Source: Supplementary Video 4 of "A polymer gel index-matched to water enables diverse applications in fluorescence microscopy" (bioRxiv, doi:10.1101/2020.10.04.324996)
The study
The authors test BIO-133, a commercial UV-curable polymer chosen for its refractive index near that of water, as a material for growing, holding and imaging living samples (cultured cells, Drosophila tissue, C. elegans) on light-sheet and super-resolution fluorescence microscopes.

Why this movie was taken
It is one of the live-cell tests of super-resolution imaging through the polymer. Wild-type HCT-116 human colon carcinoma cells were grown on a 50 µm BIO-133 film on a glass-bottom dish and transfected with EGFP-LAMP1, which marks lysosomes (shown in grey, single panel). No drug or other perturbation is described. Imaging was by instant structured illumination microscopy (iSIM) with a 60x, NA 1.2 water objective, through the glass and film. Each frame is a lateral maximum intensity projection of a deconvolved volume (26 slices, 0.5 µm apart), bleach-corrected and median-filtered. There are 60 volumes about 7 s apart; the printed clock runs from 0 to 416 s. Scale bar 5 µm.

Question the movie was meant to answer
What can be seen of lysosomes and their behaviour over time when a living cell is imaged through the polymer film?

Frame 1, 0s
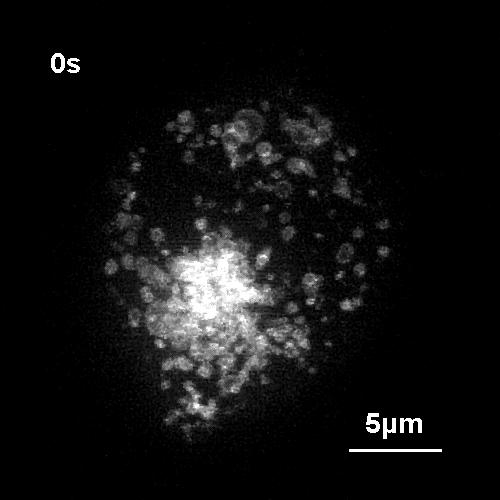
This HCT-116 carcinoma cell carries EGFP-LAMP1, a glycoprotein that spans the limiting membrane of lysosomes and late endosomes, so the signal outlines these compartments rather than their acidic contents. Lysosomes receive cargo from endocytosis and autophagy, degrade it, and exchange membrane by fusion, brief contacts and fission. In other cells, dynein carries them along microtubules toward the centrosome and kinesins carry them outward, and the balance sets how many sit centrally or peripherally. With no drug applied, the series probes this resting traffic: which organelles move, touch, merge or divide over about seven minutes.

At the start the population is polarised. A dense, intensely labelled mass fills one side of the cell, probably around the centrosome; part of it may be Golgi holding newly made EGFP-LAMP1, and the depth projection stacks organelles there. Scattered individuals, mostly 0.5–1 µm across, reach the cell's edge. Many have a bright rim and dimmer lumen, as expected of a membrane protein, and one on the far side is swollen to about 2 µm, with smaller ones against it. These could be docked or merely overlapping in depth. The sparse zone between mass and far edge probably includes the unlabelled nucleus. One frame cannot show motion.

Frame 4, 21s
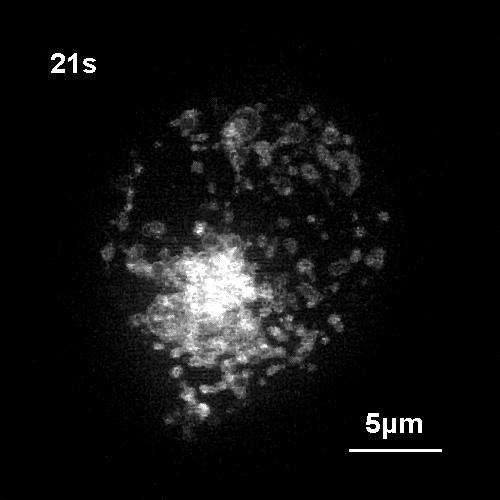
The cell is reshuffling individual lysosomes while keeping its overall layout: the dense central mass holds its place, but its margins and the outlying organelles rearrange within 21 s. On the far side, a compact cluster loosens into separate rings and a curved chain along the cell edge. This shows that it was largely a group of distinct organelles rather than one compartment. Organelles at the mass's outer border likewise regroup, some into short rows or elongated profiles.

Shifts of about a micrometre over seconds would fit motor-driven runs and pauses on microtubules, though nothing here labels tracks or motors, and crowded organelles cannot be followed with certainty at 7 s intervals. Not all are mobile: one bright lysosome just outside the mass barely moves. The swollen compartment persists and its smaller neighbours stay against it, which makes tethering more likely than chance overlap. No clear fusion is visible, and the rows could be tubules or merely adjacent vesicles.

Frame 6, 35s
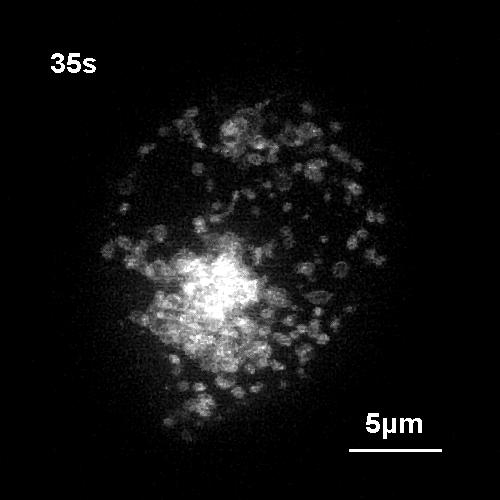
The lysosomes keep exchanging neighbours around a stable central mass, and a possible tubular carrier appears between the mass and the far-side cluster. At 21 s a thin LAMP1-positive strand hangs from the swollen compartment's group. A similar strand then lies successively nearer the mass, and by 35 s it is a curved process 1–2 µm long beside the bright, nearly stationary lysosome. If it is one object, it advanced roughly 1 µm per 7 s, which would fit a tubule budding off and being drawn inward along a microtubule. The frames do not resolve its scission, and different vesicles could line up similarly.

The rows below the mass and along the far edge have become mostly separate round organelles. Many were therefore probably adjacent vesicles, although fission of short tubules is not excluded. One outlying elongated profile rounds up while another becomes spindle-shaped, so the membranes deform, perhaps under motor pull, or are simply tilting. The swollen compartment's outline is now less distinct, without clear fusion or rupture.

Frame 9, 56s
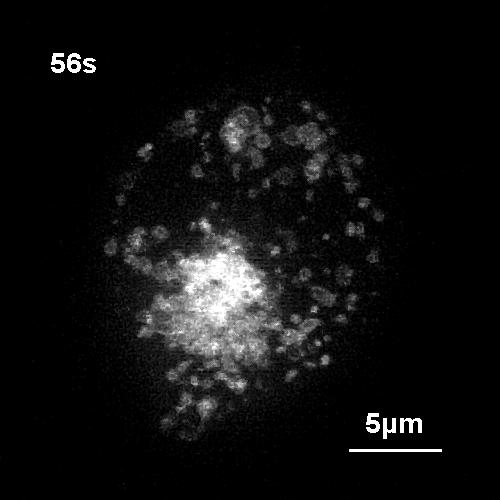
The lysosomes keep up local, reversible contacts while the central mass holds its place. The possible tubular carrier has lost its extended form by 42 s, leaving only short profiles beside the bright, nearly stationary lysosome, which persists. It may have fused there, shortened or broken up. A chance line of vesicles dispersing is equally possible, so inward delivery remains unproven.

Below the mass, round organelles line up by 49 s into a rod about 2 µm long, then appear as shorter, separate pieces by 56 s. That fits brief docking along a shared track better than lasting fusion, although a short-lived tubule dividing again would look similar. On the mass's outer flank, others gather into an elongated chain, and the spindle-shaped organelle becomes a tilted oval, so its membrane is pliable or turning.

The swollen far-side compartment is clearly outlined again, with brighter neighbours on its flank, so its earlier fading was not rupture. At the cell's opposite tip, a dim ring about 2 µm wide is now apparent: either a second enlarged endolysosome or small vesicles encircling an unlabelled space.

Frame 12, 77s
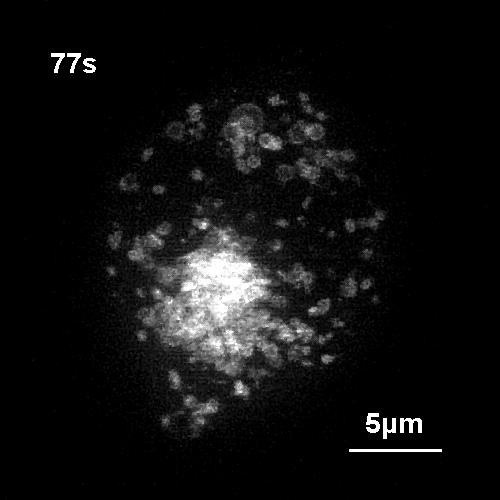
Over these 21 s the cell keeps regrouping its lysosomes locally, without a net shift toward the centre or the edge. The bright lysosome beside the mass again hardly moves, while a small LAMP1-positive organelle appears next to a faint ring near the cell edge and then lies progressively farther inward, about 0.8 µm over 14 s. That slow drift could be intermittent dynein transport or loose tethering; budding from the ring is possible, but no neck is seen.

Below the mass, the scattered row thins to a few bright organelles as the mass's lower border becomes more clearly granular. Some have probably joined it, though identities are lost in the crowd.

The swollen compartment is now a distinct ring with a smaller, brighter organelle overlapping it and a chain of small rings below. Nearby, two lysosomes form a tight pair, which could be docking or early fusion. The large ring at the opposite tip persists with vesicles around its rim, so it was not a momentary alignment, but its nature remains unresolved.

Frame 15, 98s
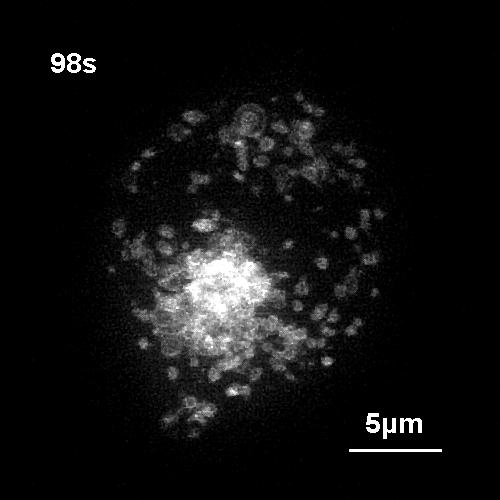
The cell keeps lysosomes in contact-and-separate cycles around its stable central mass. The small organelle that began near the edge ring appears to continue inward: two steps of about 0.4 µm, then roughly 1 µm between 91 and 98 s, which leaves it beside a nearly stationary pair. Slow movement followed by a jump would fit motor transport with pauses better than a loose tether, but the longest step is also where identity is least certain.

The bright lysosome bordering the mass elongates and becomes larger, reaching just over 1 µm with a dimmer neighbour against it. Fusion would add membrane this way, but docking or overlap could look the same. On the mass's flank away from the near edge, organelles that form an oblique chain at 84 s are mostly separate by 98 s, so they were probably neighbours rather than one tubule.

The swollen compartment now shows a nested ring, consistent with an internal vesicle or an organelle above or below it. Below it, a stalk-like profile at 91 s becomes a short rod, either an emerging tubule or aligned vesicles. Where the tight pair lay, one ring remains by 91 s with only about half the LAMP1 signal, so one member probably left and the two had not fused.

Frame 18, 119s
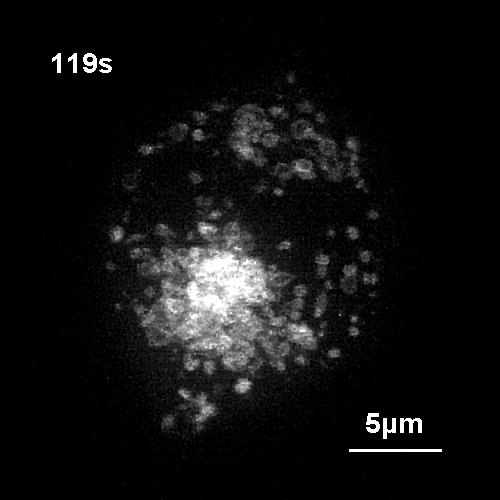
The lysosomes keep regrouping around the stable mass, and one contact now looks like a good candidate for fusion. Just below the mass, two touching organelles stay side by side to 105 s, become a single tilted oval by 112 s and then a rounder, bright body just under 1 µm across. Two membranes merging and relaxing into a sphere would look like this. The single body also keeps nearly all the LAMP1 signal of the pair, whereas one organelle swinging over the other should lose signal in a maximum projection. Tight packing below resolution remains possible, and persistence as a single body would favour fusion.

Nearby, an elongated profile seen at 112 s gives way to two separate round organelles, through either fission or neighbours parting. The bright lysosome at the mass border thins, then shortens again, which weakens the earlier idea that it had grown by fusion.

Beside the swollen compartment, the rod shortens into a bright patch against it, more like regrouping vesicles or retraction than a released tubule. On the mass's flank nearest the cell edge, a ring about 2 µm wide is clear at 112 s but blurred by 119 s, so it may be an enlarged endolysosome or a passing arrangement of vesicles.

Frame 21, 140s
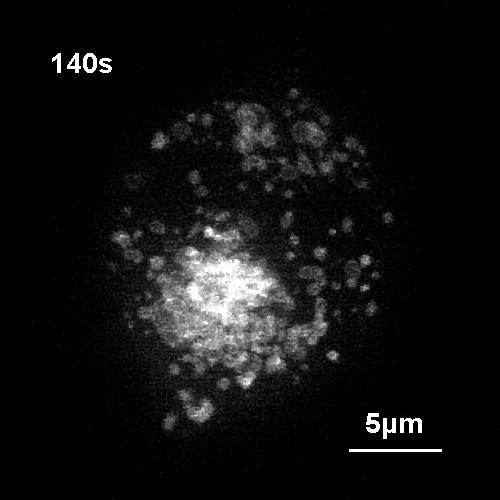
The cell now appears to send an organelle outward from the central mass. A faint LAMP1-positive body at its flank, already tapered toward the edge at 119 s, stretches further by 126 s, rounds into an oval just over 1 µm long by 133 s, and by 140 s lies about 1.2 µm beyond its 126 s position, against a neighbour. A tapered leading end fits pulling toward the periphery, probably by kinesin, though identity is inferred.

The fusion candidate below the mass is less secure. Others line up beside it at 126 s, when it dims by about a fifth as a dimmer neighbour appears against it; by 133 s it is bright again and the neighbour stands apart. A partner separating and another joining would also give this, so fusion stays possible but unproven.

On the flank where the outward body left, organelles curve around an unlabelled gap, then form a bent chain, showing how neighbours can mimic a large ring. The bright, nearly stationary lysosome joins a ring-like profile by 133 s that flattens to about 2 µm long: either membrane remodelling or neighbours shifting in projection.

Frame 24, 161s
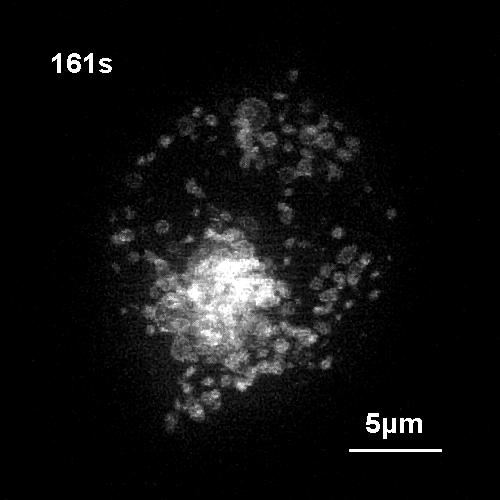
The cell is loosening lysosome groups around the mass, which keeps its place. On the outer flank, the bent chain parts from the mass by 147 s and breaks up; by 161 s a loose field of separate rings lies there, so its members were mostly docked neighbours. The organelle sent outward at 140 s may have gone nearly 2 µm farther, since an oval ring now sits closer to the edge, but a similar one was already nearby.

A fission candidate appears at the far-side edge: a bright lysosome elongates by 147 s, shows a smaller body beside it by 154 s, and by 161 s a small pair lies about 1.5 µm away along the edge. Overlapping vesicles drawn apart by motors would look alike.

The fusion candidate below the mass stretches and abuts a row of organelles, so its single identity is less certain. The swollen compartment remains intact, about 1.8 µm across, with small lysosomes still attached or overlapping.

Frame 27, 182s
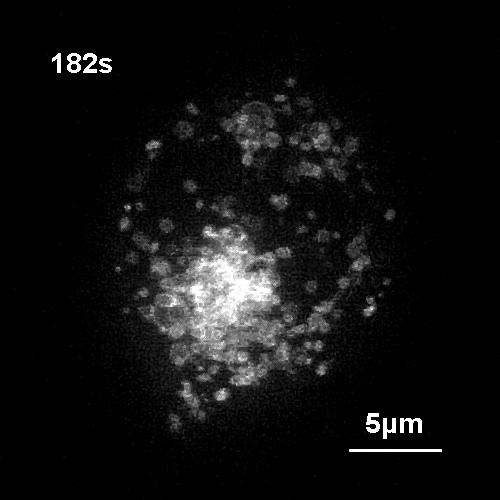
The cell is regrouping outlying lysosomes into files while the central mass stays in place. On the mass's flank away from the near edge, the loose field of rings draws together from 168 s and by 182 s forms a curved file about 5 µm long, joining the mass's lower flank to the edge. Such alignment would fit organelles sharing a microtubule or being confined along a boundary, perhaps the nucleus; a faint stretch between members could be a tubule or small vesicles.

At the far-side edge, small bodies line up at 168 s, but the separate pair is gone by 182 s, leaving one compact bright organelle. This weakens the earlier fission reading and favours reversible regrouping. Between the mass and the swollen compartment, neighbours close up into a lobed body about 1 µm wide, more like docking than completed fusion.

On the flank nearest the cell edge, a ring nearly 2 µm wide is clear at 175 and 182 s with a bright organelle against it. It lies where a similar ring was seen at 112 s, so it may be the same enlarged endolysosome, intermittently hidden by the crowd. The swollen compartment persists, with small lysosomes crowding its side.

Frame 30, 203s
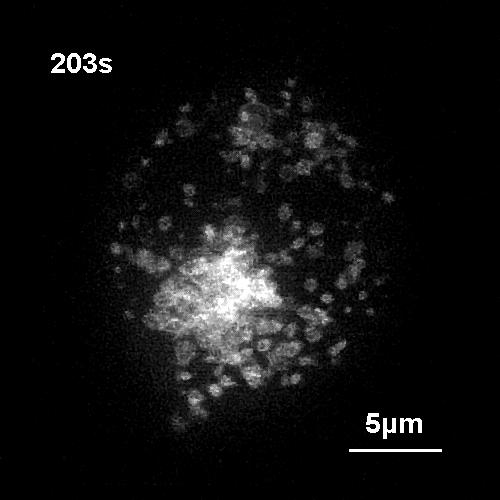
The cell is taking apart the files it had just formed, while the central mass stays in place. The curved file from the mass's lower flank toward the edge breaks up from 189 s, and by 203 s most of it is separate round organelles and small groups. It was therefore mainly lysosomes briefly lined up, not one long tubule.

Beside the mass, facing the sparse zone, a stubby profile at 189 s becomes a slender rod nearly 2 µm long by 196 s, pointing away from the mass. By 203 s smaller bodies lie along roughly the same line. A tubule stretched outward by a motor and then cut would look like this, but so would vesicles spacing out along a track; no neck is resolved.

The 2 µm ring on the mass's near-edge flank still encloses a dim round space at 189 s, with a smaller ring against its lower side, but is hard to separate from its neighbours by 203 s. It could have been an arrangement of vesicles that dispersed or an enlarged endolysosome now hidden by organelles above or below. The swollen far-side compartment, by contrast, persists, with a small bright organelle inside or overlapping its rim.

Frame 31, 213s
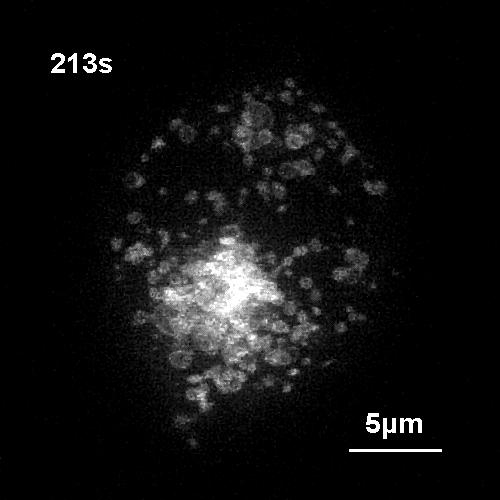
The cell goes on reassembling lysosomes into files around the mass. On the side facing the sparse zone, organelles that were scattered at 203 s now form a beaded line nearly 3 µm long, joined to the mass by a thin LAMP1-positive strand. The line lies where the slender rod stood at 196 s and points the same way, as expected if lysosomes keep using one microtubule or bundle. The strand could also be a membrane tubule drawn from the mass, but earlier files broke up into separate vesicles, so alignment is the safer reading.

Below the mass, separate organelles crowd into a cluster about 2 µm wide, with individual rims still visible, so they have gathered rather than fused. Beside it, a blurred body resolves into a ring just over 1 µm across, probably one enlarged endolysosome.

Several lysosomes now lie within the sparse zone; if the nucleus is there, they probably pass above or below it. The swollen compartment persists, with two distinct rings against its side.

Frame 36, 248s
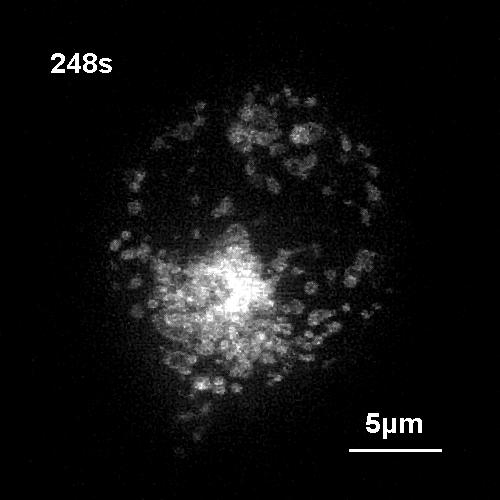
The cell again dismantles a lysosome file within seconds, then reuses its path. Beside the mass, the beaded line tightens by 220 s into a rod about 2 µm long reaching the mass, but by 227 s mostly separate rings remain. At 248 s a thin strand lies in nearly the same place and direction. Its return favours organelles reusing one microtubule, although repeated extension of a tubule is possible.

Below the mass, the crowded cluster flattens into a short bar, curves around an unlabelled gap by 234 s, then splits into individuals. This supports gathering without fusion. Meanwhile the cell's tip beyond it is emptying: where a lysosome group sat at 182–203 s, only dim, elongated remnants are left from 220 s, while organelles crowd the mass's lower border. Transport toward the mass would do this, as would the tip thinning or pulling back.

The nearby ring remains recognisable at 248 s, though less round and with a neighbour against it, favouring a real enlarged endolysosome. Fewer lysosomes now lie over the sparse zone, while others line the cell edge, probably along the cytoplasm bordering the nucleus. The swollen compartment becomes hard to separate from its crowded neighbours, without clear fusion.

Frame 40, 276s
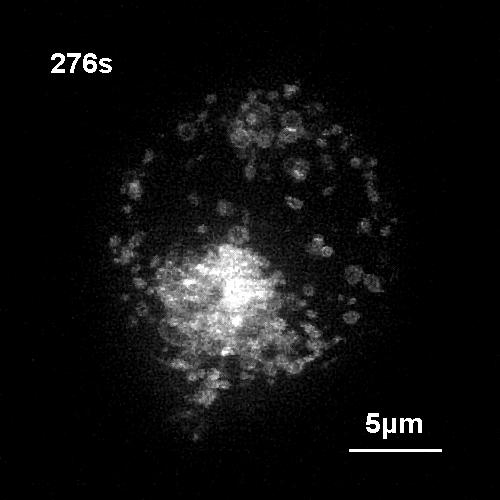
The cell sets one lysosome moving and parks others, while the central mass keeps its place. An oval organelle over the sparse zone sits still until 262 s, then moves about 0.6 µm by 269 s and, if it is the same one, 1.1 µm more by 276 s. Between it and the mass, the strand has given way to separate organelles by 262 s, and two of them meet farther out by 269 s and stay pressed together at 276 s, which favours vesicles spread along a track over a lasting tubule.

The swollen far-side compartment is again a distinct ring with a small organelle inside or overlapping it, so it had not been lost by fusion. Beside it, two ring-shaped lysosomes meet at a short, bright, flattened border, as expected of two LAMP1-bearing membranes pressed together: contact, not yet merging. Another lobed body becomes a round ring about 1 µm wide with a bright patch, through fusion or a turn in projection.

At the cell edge nearest the mass, two rings seen at 248 s lie within a bar over 2 µm long by 255–262 s, which shortens to a compact body by 276 s. A ring at the mass's apex, visible since about 234 s, persists and is probably an enlarged endolysosome. Below the mass, organelles regroup toward the tip, and a new curved file forms at its lower flank.

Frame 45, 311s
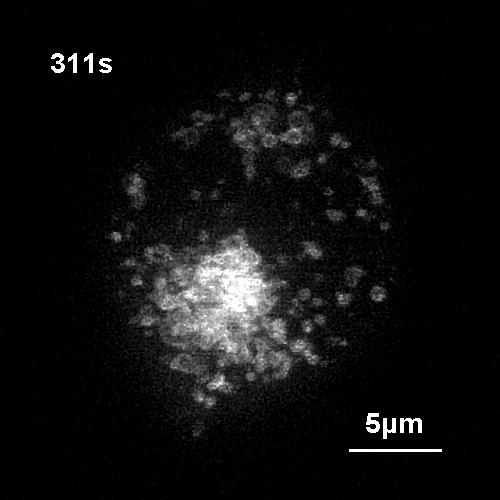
The cell carries one lysosome on its clearest run so far while most others stay in local groups. The oval organelle over the sparse zone travels about 2.3 µm toward the nearest cell edge between 276 and 304 s, then stays put to 311 s. Its roughly 0.1 µm/s average, steady course and abrupt pause fit motor transport on a microtubule. But the path curves past the mass: only about 1.1 µm of it takes the organelle farther from the mass, so if microtubules radiate from there, neither kinesin nor dynein can be assigned.

The two touching organelles parked between this path and the mass remain there, seen as one body at 283 s and as two again at 290–304 s. The far-side rings pressed together at 276 s also remain adjacent but distinct, so contacts can last over 30 s without fusion. At the cell edge nearest the mass, the compact body persists too. The far-side ring with a bright patch and the swollen compartment are still present.

Below the mass, organelles gather into a compact bright body by 297 s, then separate into several by 311 s, again favouring reversible clustering. The curved file at the lower flank has broken up. The ring at the mass's apex now abuts or overlaps it, possibly drawn inward.

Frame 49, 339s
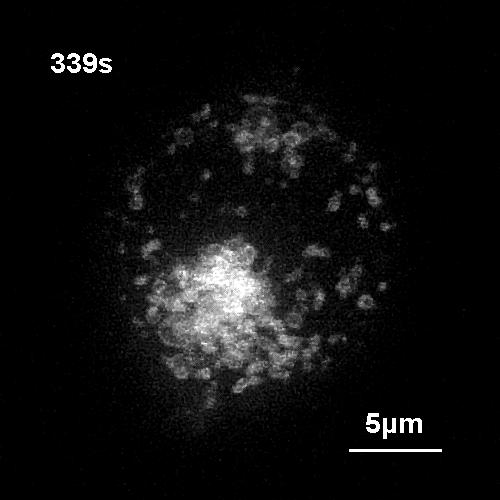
The cell now shows stop-and-go lysosome behaviour, with organelles holding still and then moving briefly, while the mass keeps its place. The lysosome that made the long run remains parked to about 325 s, then shifts only about 0.5 µm toward the far side and stretches, so its halt was lasting, perhaps through tethering or loss of motor engagement. Nearer the mass, the two parked organelles lie end to end as a tilted bar at 318 s, appear as one round body by 325 s, and form a bar over 1 µm long by 339 s. Their repeated reappearance as two suggests docking and overlap rather than one organelle changing shape.

Near the cell edge, a ring holds still until 325 s, then lies nearly 1 µm farther inward by 332 s, as a short dynein-driven step would produce. On the far side, the ring with a bright patch stretches, then comes up against the cluster as a separate ring, favouring docking. Below the mass, scattered organelles crowd into its lower border with individual profiles still visible: gathering again, without clear fusion. The tip beyond is left with little more than a faint profile.

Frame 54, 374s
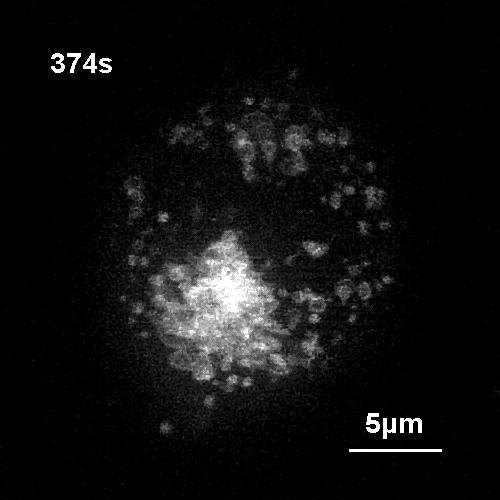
The lysosomes now make short excursions from the mass. On the side facing the sparse zone, a ring-shaped organelle protrudes by 353 s, stands nearly clear of the mass at 360 s, then is back against its apex by 367 s, about 0.5 µm out and back. Opposing kinesin and dynein pulls, or an elastic tether, could produce this reversal; no lasting release follows, but the apex stays pointed.

The parked group nearer the mass gains about 70% in LAMP1 signal between 339 and 346 s and broadens, so another lysosome has probably joined it; it then stays bright and lobed without travelling. By 374 s a thin strand lies between it and the mass, in the corridor where strands were seen at 196–248 s.

On the far side, a stalk below the swollen compartment lengthens to nearly 2 µm by 360 s, then appears beaded, with a second beside it. Emerging tubules remain possible, but lined-up vesicles are safer.

The tip below the mass has lost most of its lysosomes. One lies between mass and tip, and a dim LAMP1-positive body appears farther out at 360 s and stays put through 374 s. Lysosomes occupied nearly the same spot earlier, so it is probably within the cell, though its arrival is unseen.

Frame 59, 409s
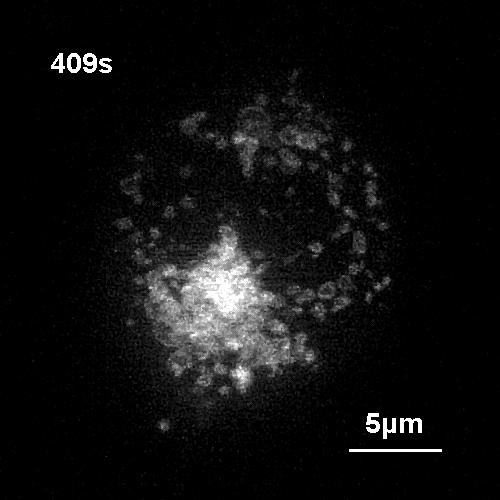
The cell now breaks up the parked group nearest the mass, leaving one lysosome that partners join and leave. Two lie side by side at 381 s; at 388 s a single round body holds only about half of their signal, so the other probably left rather than merged. A pair is seen again at 402 s and a single ring by 409 s, once more with about half the signal. The partner lies on the edge side at 381 s but on the mass side at 402 s, so it may be two different lysosomes. These look like brief contacts without lasting fusion.

Between this lysosome and the mass, the faint LAMP1-positive strand recurs with changing length, reaching over 2 µm at 409 s. A tubule that extends and retracts would fit, as would small vesicles on one track. On the far side, one stalk below the swollen compartment persists throughout as a tapered process, but at 395 s its end is a small ring, so at least part of it is a docked vesicle; the second stalk is lost.

Below the mass, lysosomes gather into a bright body about 1 µm wide, but similar clusters have dispersed. Along the edge, others line up in curved files, probably beside the nucleus.

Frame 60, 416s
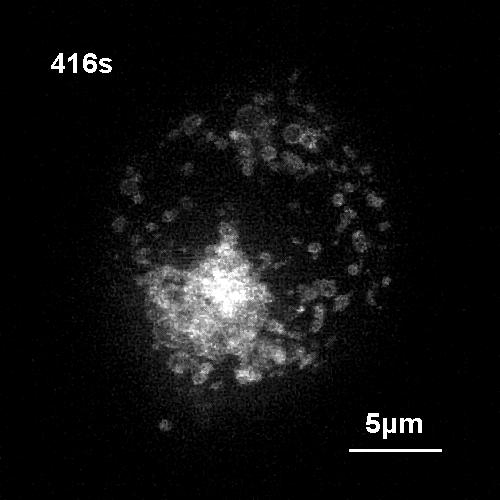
The cell ends the series still docking and separating lysosomes around its central mass. Below the swollen compartment, the tapered stalk shows separate round lobes by 416 s, so docked vesicles are likelier than a tubule. Beside it, a blurred bright bar becomes two distinct rings pressed together: contact without fusion. A pair sat here at 276 s, but it could not be followed without a break, so these may be different lysosomes.

At the mass's apex, a ring-shaped lysosome stands out once more, supporting repeated short excursions under opposing motors or a tether. The parked lysosome holds its place, while the strand toward the mass shrinks to short pieces, which fits small vesicles on a track or a retracted tubule. Below the mass, the bright body spreads into a lobed bar, so it was probably a cluster.

Over seven minutes, resting traffic is active but nearly balanced. The far side holds 11–13% of the LAMP1 signal throughout, with brief runs, reversible contacts and no proven fusion or fission. The exception is the tip below the mass, whose LAMP1-positive area falls to about a third. The mass keeps its position to within about 1 µm, but its fine texture changes as fast as the outlying lysosomes do, so its members are probably moving too.

